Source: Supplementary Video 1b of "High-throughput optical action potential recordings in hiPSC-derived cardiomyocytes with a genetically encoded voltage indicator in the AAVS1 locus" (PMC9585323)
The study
The authors put a voltage-sensitive fluorescent protein (VSFP), driven by the CAG promoter, into the AAVS1 locus of human induced pluripotent stem cells, turn these into heart muscle cells, and test optical recording of action potentials.

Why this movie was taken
It is part of the basic description of the reporter in living ventricular cardiomyocytes, here day 60 of differentiation, from the homozygous line, grown in 2D. VSFP is a membrane voltage sensor carrying Clover (green) and mRuby2 (red); depolarization is designed to raise energy transfer from green to red. Only the red (RFP) channel is shown, in one panel; a companion movie shows green. No drug or pacing is stated for this movie. Frame interval and duration are not given. Scale bar 50 µm.

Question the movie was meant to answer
Where is the red reporter signal found in these living cells, and does the signal or the cells' shape and position change over time?

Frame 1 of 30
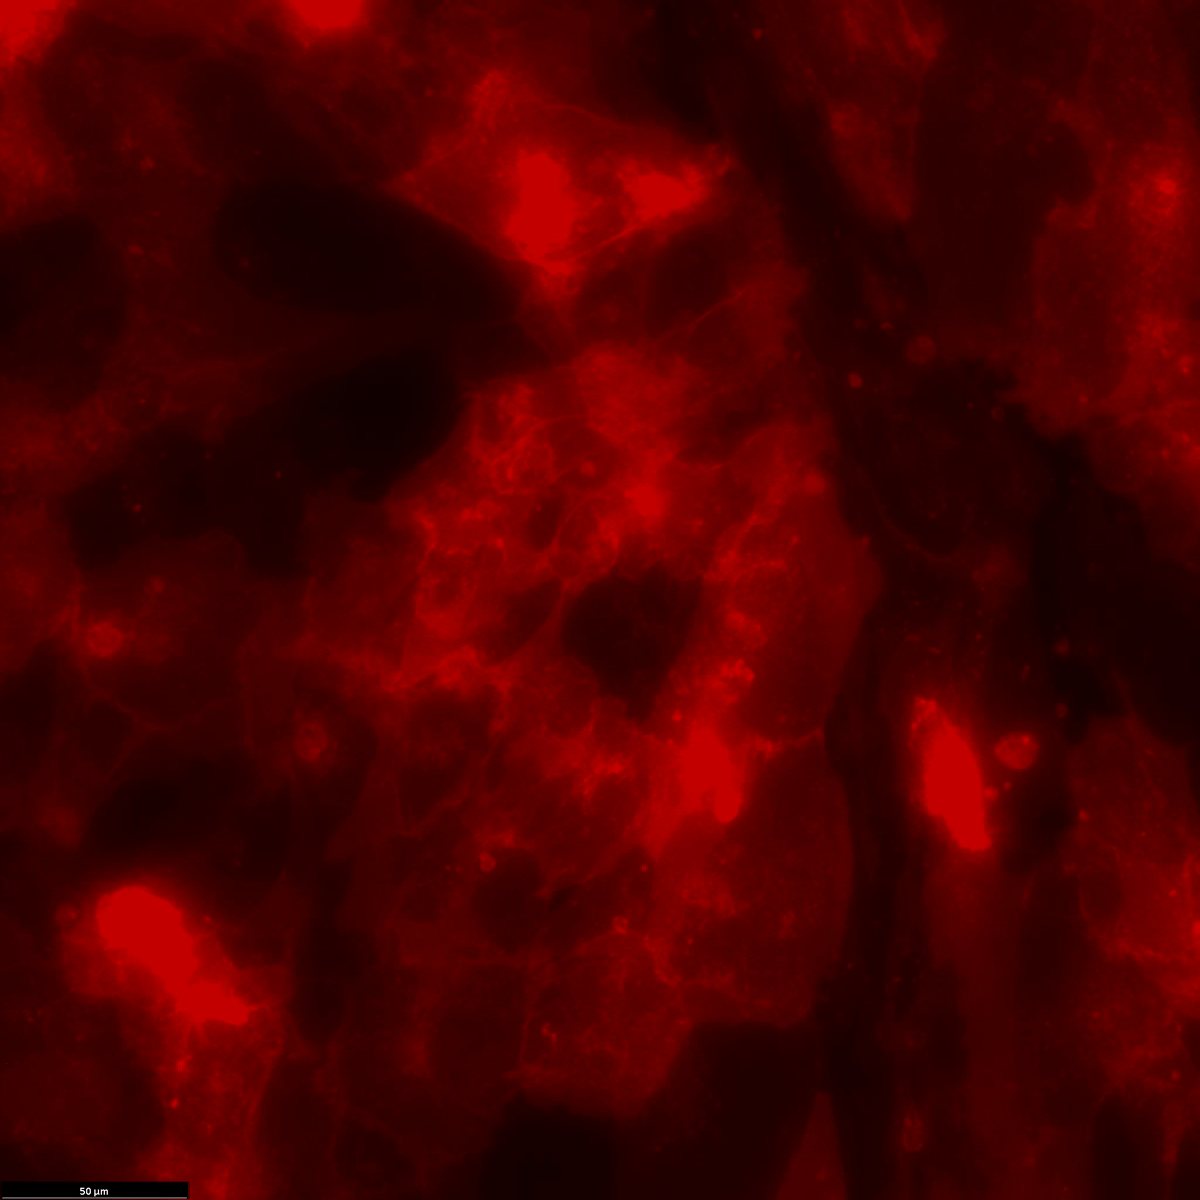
These are human ventricular cardiomyocytes grown as a 2D culture, each carrying VSFP in the AAVS1 locus under the broadly active CAG promoter. VSFP has a voltage-sensing domain in the membrane, and depolarization rearranges it so that Clover passes more energy to mRuby2. Each action potential should therefore raise mRuby2 emission slightly if the light excites Clover; if it excites mRuby2 directly, little voltage change is expected. Calcium release and sarcomere shortening follow and move the cells. The movie can test where the mRuby2 signal sits and whether brightness or shape changes over time, although without the Clover channel, voltage is hard to separate from motion.

At this moment the reporter marks a connected but uneven sheet. Thin bright lines along cell borders fit VSFP in the surface membrane, while the grainy, mesh-like signal within the central cells probably includes protein in the ER, Golgi or lysosomes, blurred by overlapping cells in what looks like widefield imaging. A few compact cells are bright to saturation, which could reflect high expression, rounding up or dying, and would hide small voltage changes there. The dark patches may be gaps, weakly expressing cells or cells out of focus; the same locus does not guarantee equal expression, and a CAG-driven calcium sensor at AAVS1 was silenced during cardiomyocyte differentiation (PMC7401084). One frame cannot show whether the cells are resting or mid-beat.

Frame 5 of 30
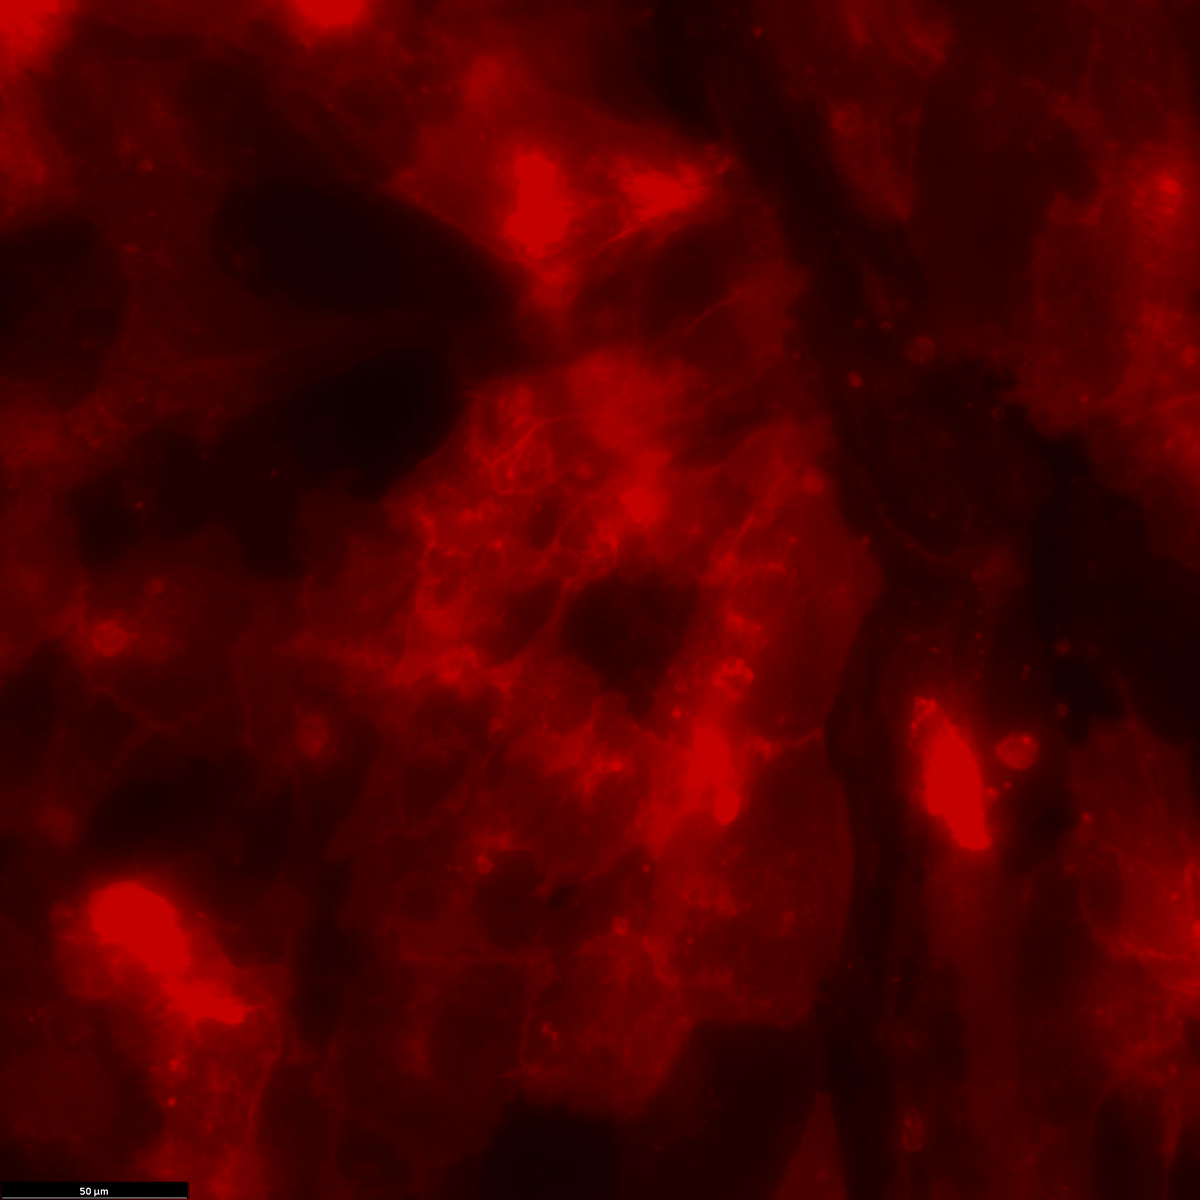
The culture is beating: attached cells are pulled out of place and spring back, as expected when sarcomeres shorten and then relax. The very bright cell on the flank opposite the dark strip is pulled outward, away from the central cells, by about 2.5 µm in frame 2, rests in frames 3 and 4, and is pulled about 2 µm outward again in frame 5. Frame 2 is only a partial pattern: a small ring and the cells around it on the same flank are still at rest. In frame 5 that ring moves 1.3 µm the other way, toward the central cells, and the sheet beyond the strip shifts too. The compact cell beside the strip and the strip itself stay almost still, so this is local deformation, not drift of the dish.

The largest movement stretches the bright pair beside the dark patches. In frame 5 tissue at one end moves about 4 µm away and the opposite tip about 2 µm the other way. These cells are probably being pulled by stronger neighbours, so their movement does not show that they contract. Their saturated area narrows and fine borders blur, while signal rises where tissue crowds together. That fits stretching and compression, with some motion or focus blur, better than a voltage response. Without frame times, no beat rate can be given.

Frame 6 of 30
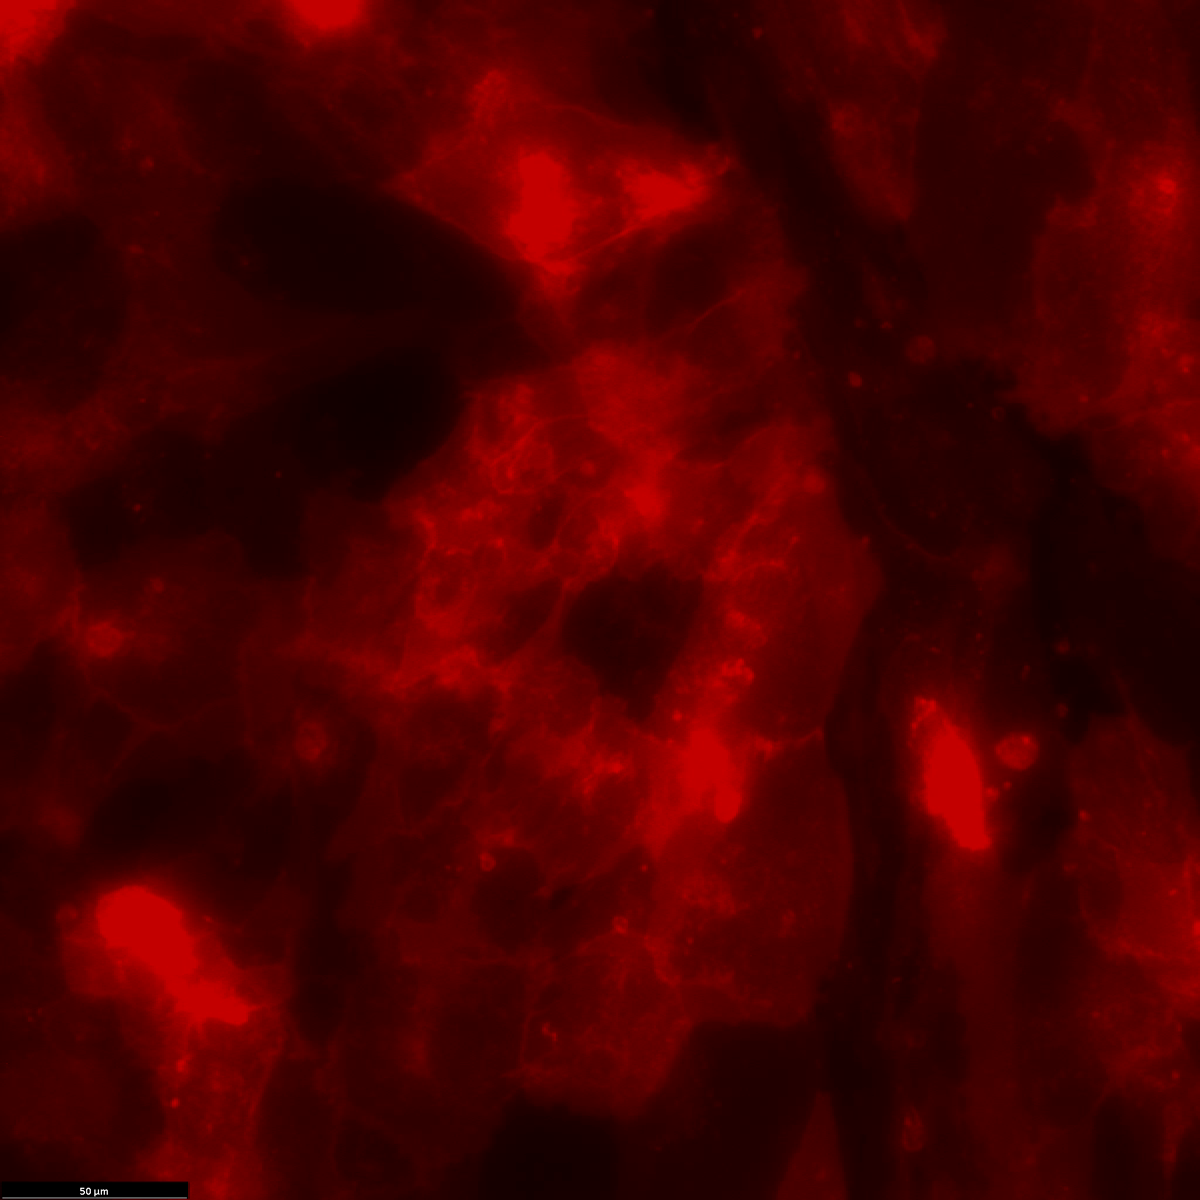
The sheet is relaxing after the pull in frame 5. The very bright cell on the flank moves about 2 µm back toward the central cells, while the ring beside it moves 1.3 µm the other way, and the stretched bright pair shortens back to its resting length. These movements reverse the earlier local deformation, and the compact cell beside the dark strip again stays put. In cardiomyocytes generally, SERCA and the sodium–calcium exchanger clear calcium so that cross-bridges detach, while titin and stretched neighbours restore length. That is probably what happens here, although calcium is not measured.

The borders of the bright pair sharpen into thin lines, which supports some VSFP being in the surface membrane, and their saturated areas broaden. A fall in mRuby2 emission on repolarization would do the reverse. The change is better explained by stretched cells recoiling and thickening, while the sharper borders show that movement has stopped or focus has returned. The grainy pool inside the central cells keeps its pattern, so the reporter itself is not visibly redistributing.

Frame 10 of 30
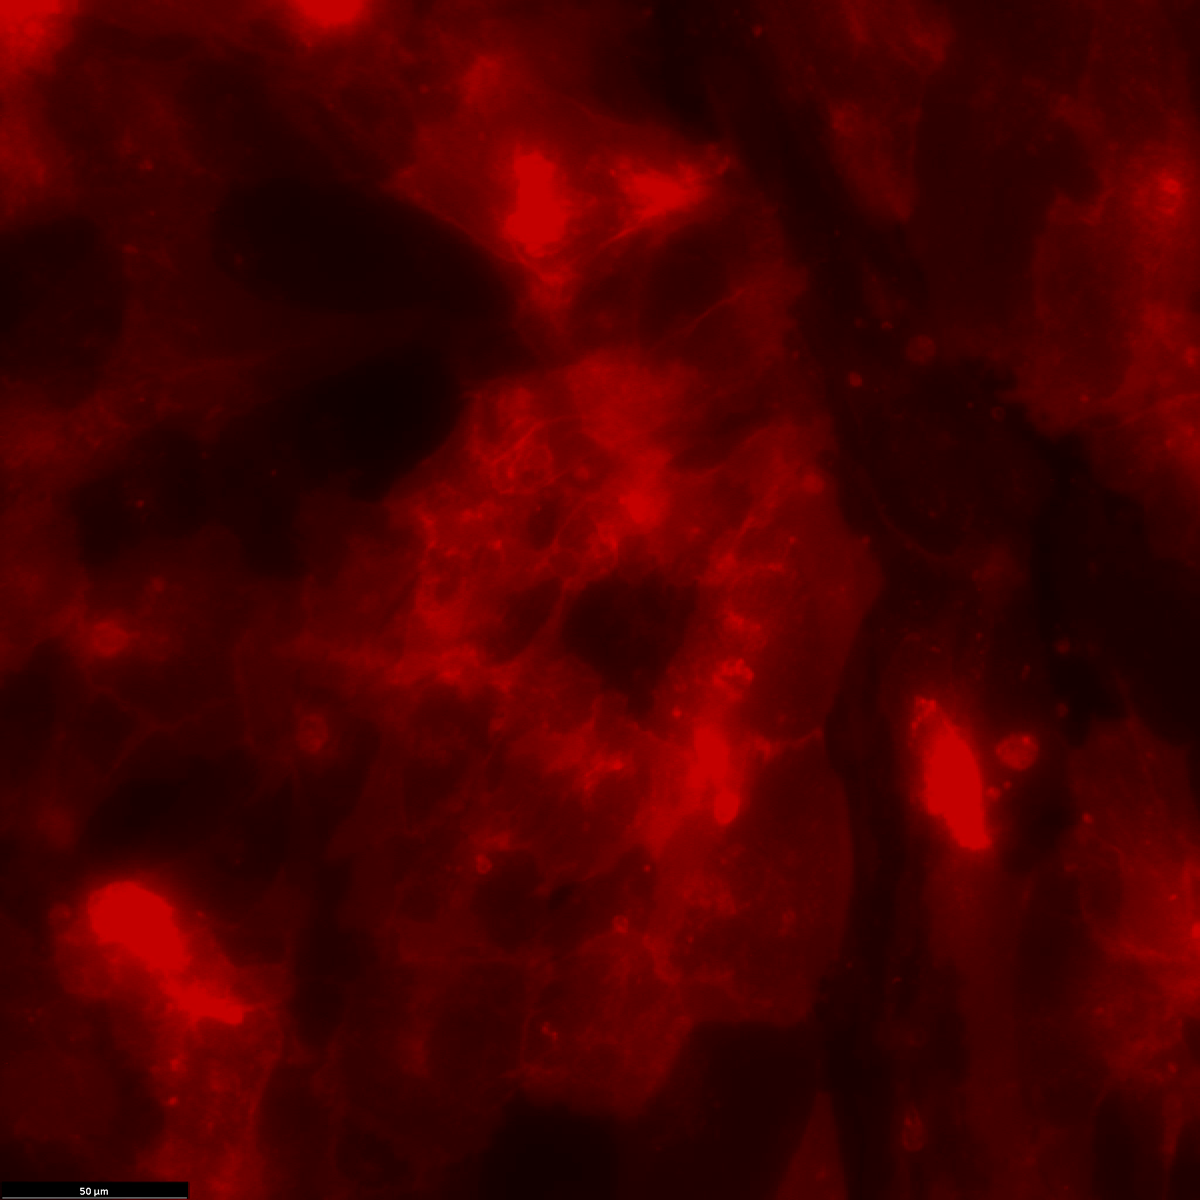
The sheet relaxes and beats twice in this interval, the first time caught only in part. In frame 7 the very bright cell on the flank is pulled about 1.2 µm outward, with a slight shift in the ring structure nearest it, while the other flank ring and the far sheet are at rest; all are back in place in frames 8 and 9. By frame 10 the bright cell has been pulled about 2.5 µm outward, the ends of the bright pair are drawn about 6 µm farther apart, and the compact cell beside the dark strip stays put. This closely repeats the frame 5 deformation, so the same cells probably pull against the same attachments on each beat, as expected if an action potential triggers calcium release and sarcomere shortening.

Displaced shapes have now appeared in frames 2, 5, 7 and 10, two or three frames apart. That spacing could come from a fairly steady rhythm, although sampling may be too sparse to catch every beat.

In the bright pair, the saturated area narrows again and the outer border blurs, yet fine texture at the tip stays clear. That mixture fits cells being stretched, and perhaps tilted through focus, not a uniform voltage response. The reporter's distribution otherwise holds.

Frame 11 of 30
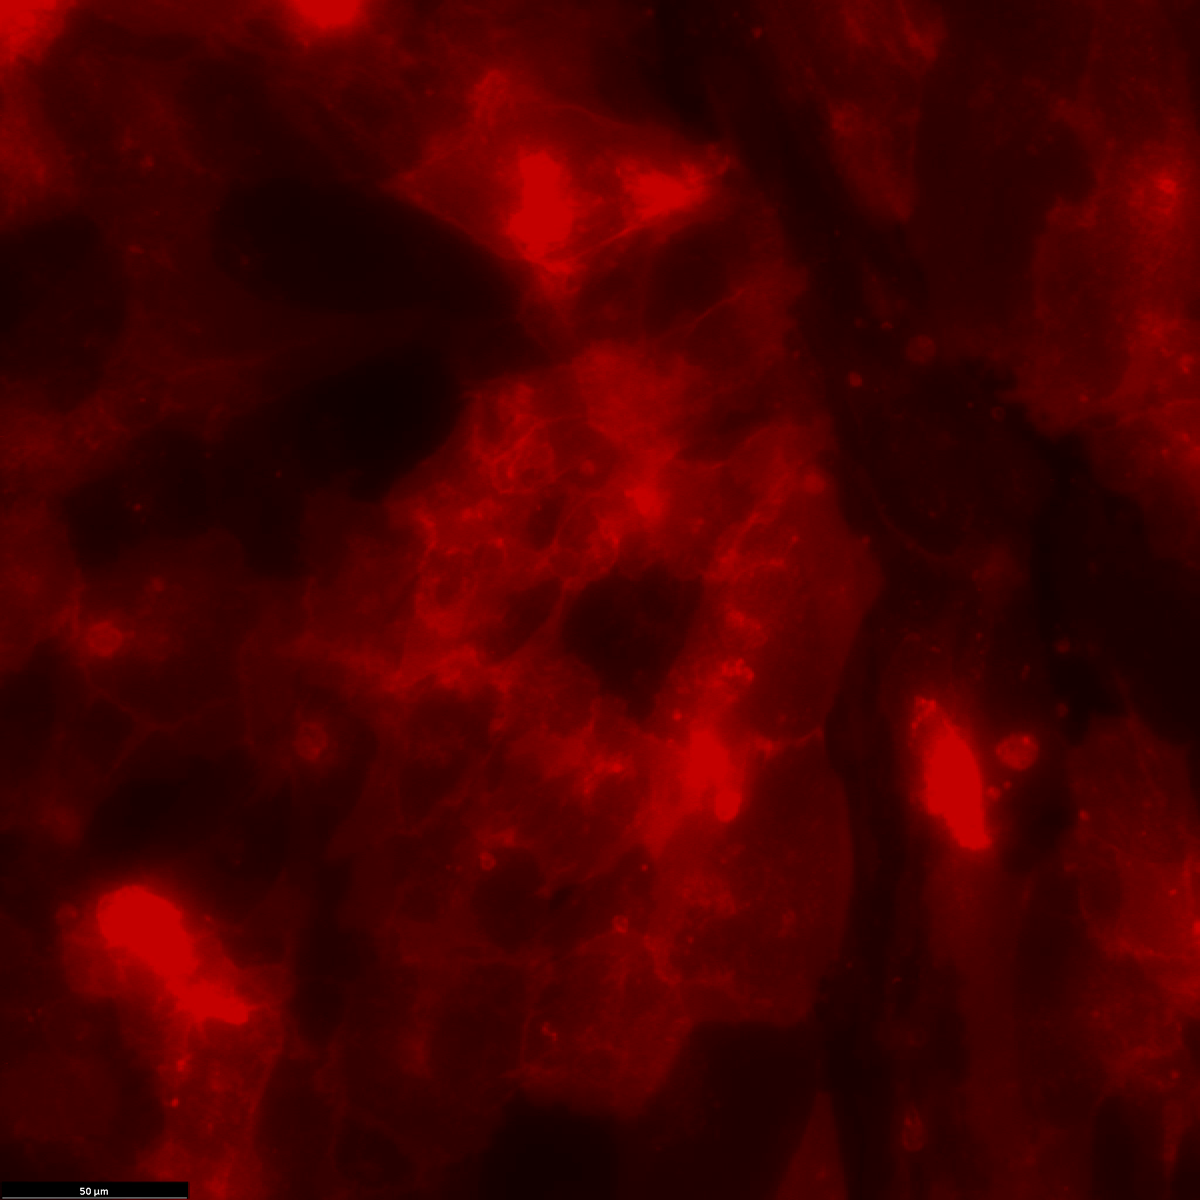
The culture is relaxing again, and the cells return to nearly their resting layout within one frame interval, as they did from frame 5 to 6. The very bright cell on the flank moves about 2.5 µm back inward, while the ring-shaped structures near it return on separate paths. Beyond the dark strip, the far sheet also shifts by up to about 1.6 µm, toward the strip, yet the compact cell and the strip between them stay put. Both sides therefore relax in the same interval. Because the tissue between does not move, a mechanical pull across it is unlikely; shared excitation through gap-junction-coupled cells, within the strip or outside the field, could explain this, though coincidence cannot be excluded.

Membrane-like VSFP lines sharpen along the bright pair and among the central cells, and the pair's saturated area broadens as these cells recoil by about 6 µm end to end. As before, recoil from stretch and return to focus explain this better than repolarization, which should dim mRuby2 if it acts at all. The elastic recovery suggests that cell attachments survive each beat, and the grainy reporter pool keeps its pattern.

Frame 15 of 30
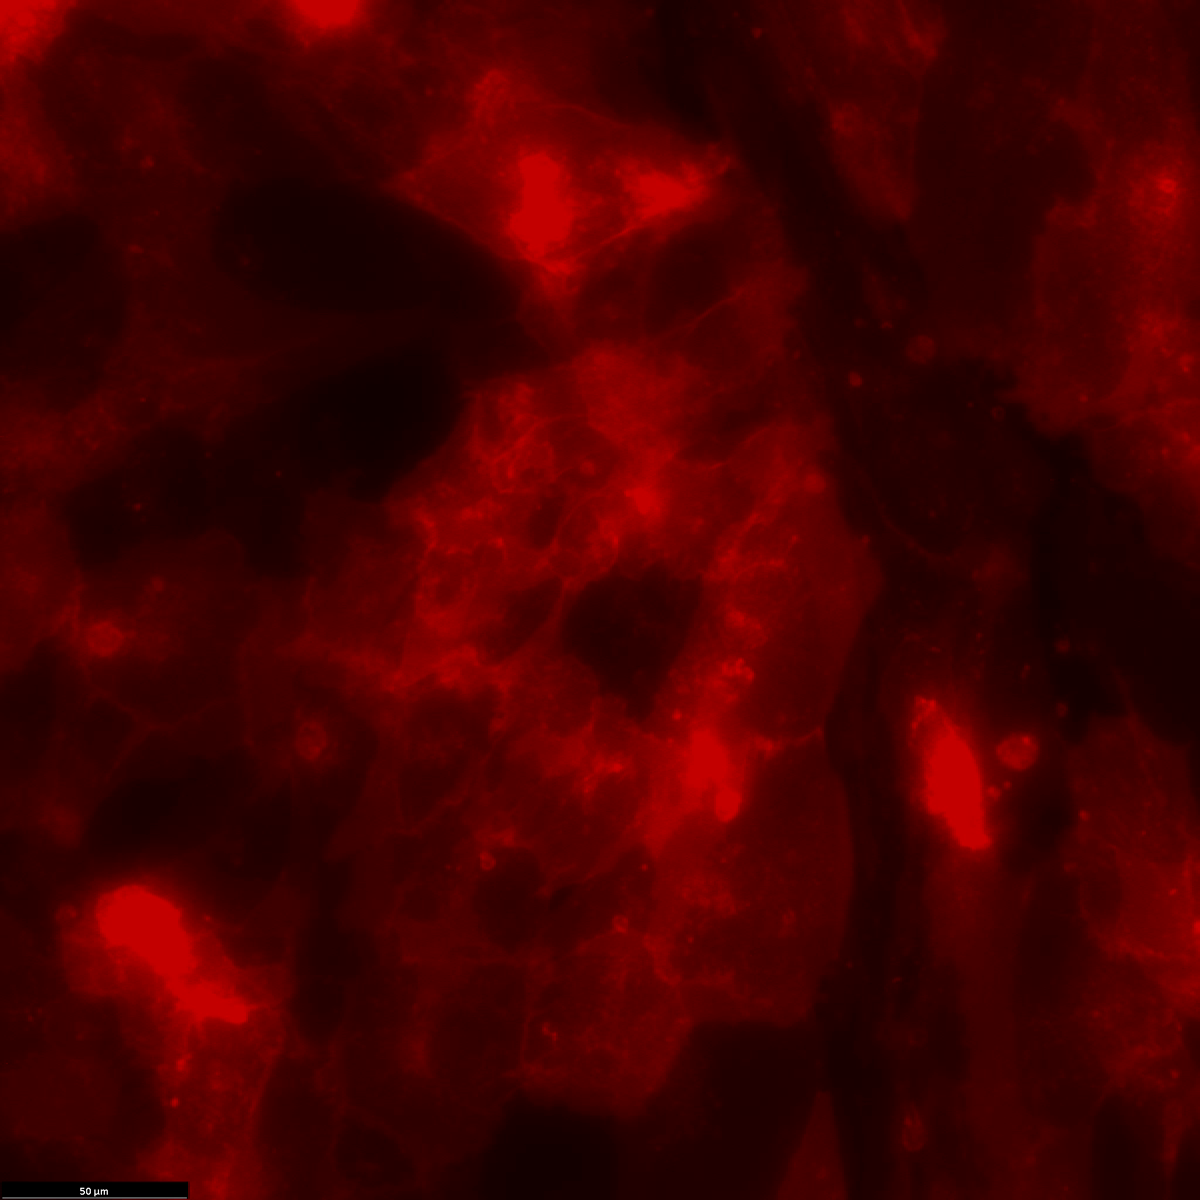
The culture is relaxed through most of this interval, with no clear new beat. In frame 12 the very bright cell on the flank still lies about 0.4 µm outward while its neighbours, including the rings, are at rest. This is probably the tail of a beat that peaked between frames, since frame 11 had already recoiled. From frame 13 to 15 the cells hold their places, the longest run of undisplaced frames so far. The beat expected from the earlier spacing was either missed or delayed, and brief contractions falling between frames would not be seen.

With the cells still, the mRuby2 pattern is stable: membrane-like borders stay thin and the grainy pool inside the central cells keeps its texture. Brightness is not quite steady, though. The saturated area of the bright pair shrinks by about 7% from frame 11, and the whole field has lost about 6% of its signal since frame 1. Because resting borders stay equally sharp, photobleaching is a likelier cause than focus drift. No blebbing or detachment appears, so neither imaging nor beating has visibly damaged the sheet.

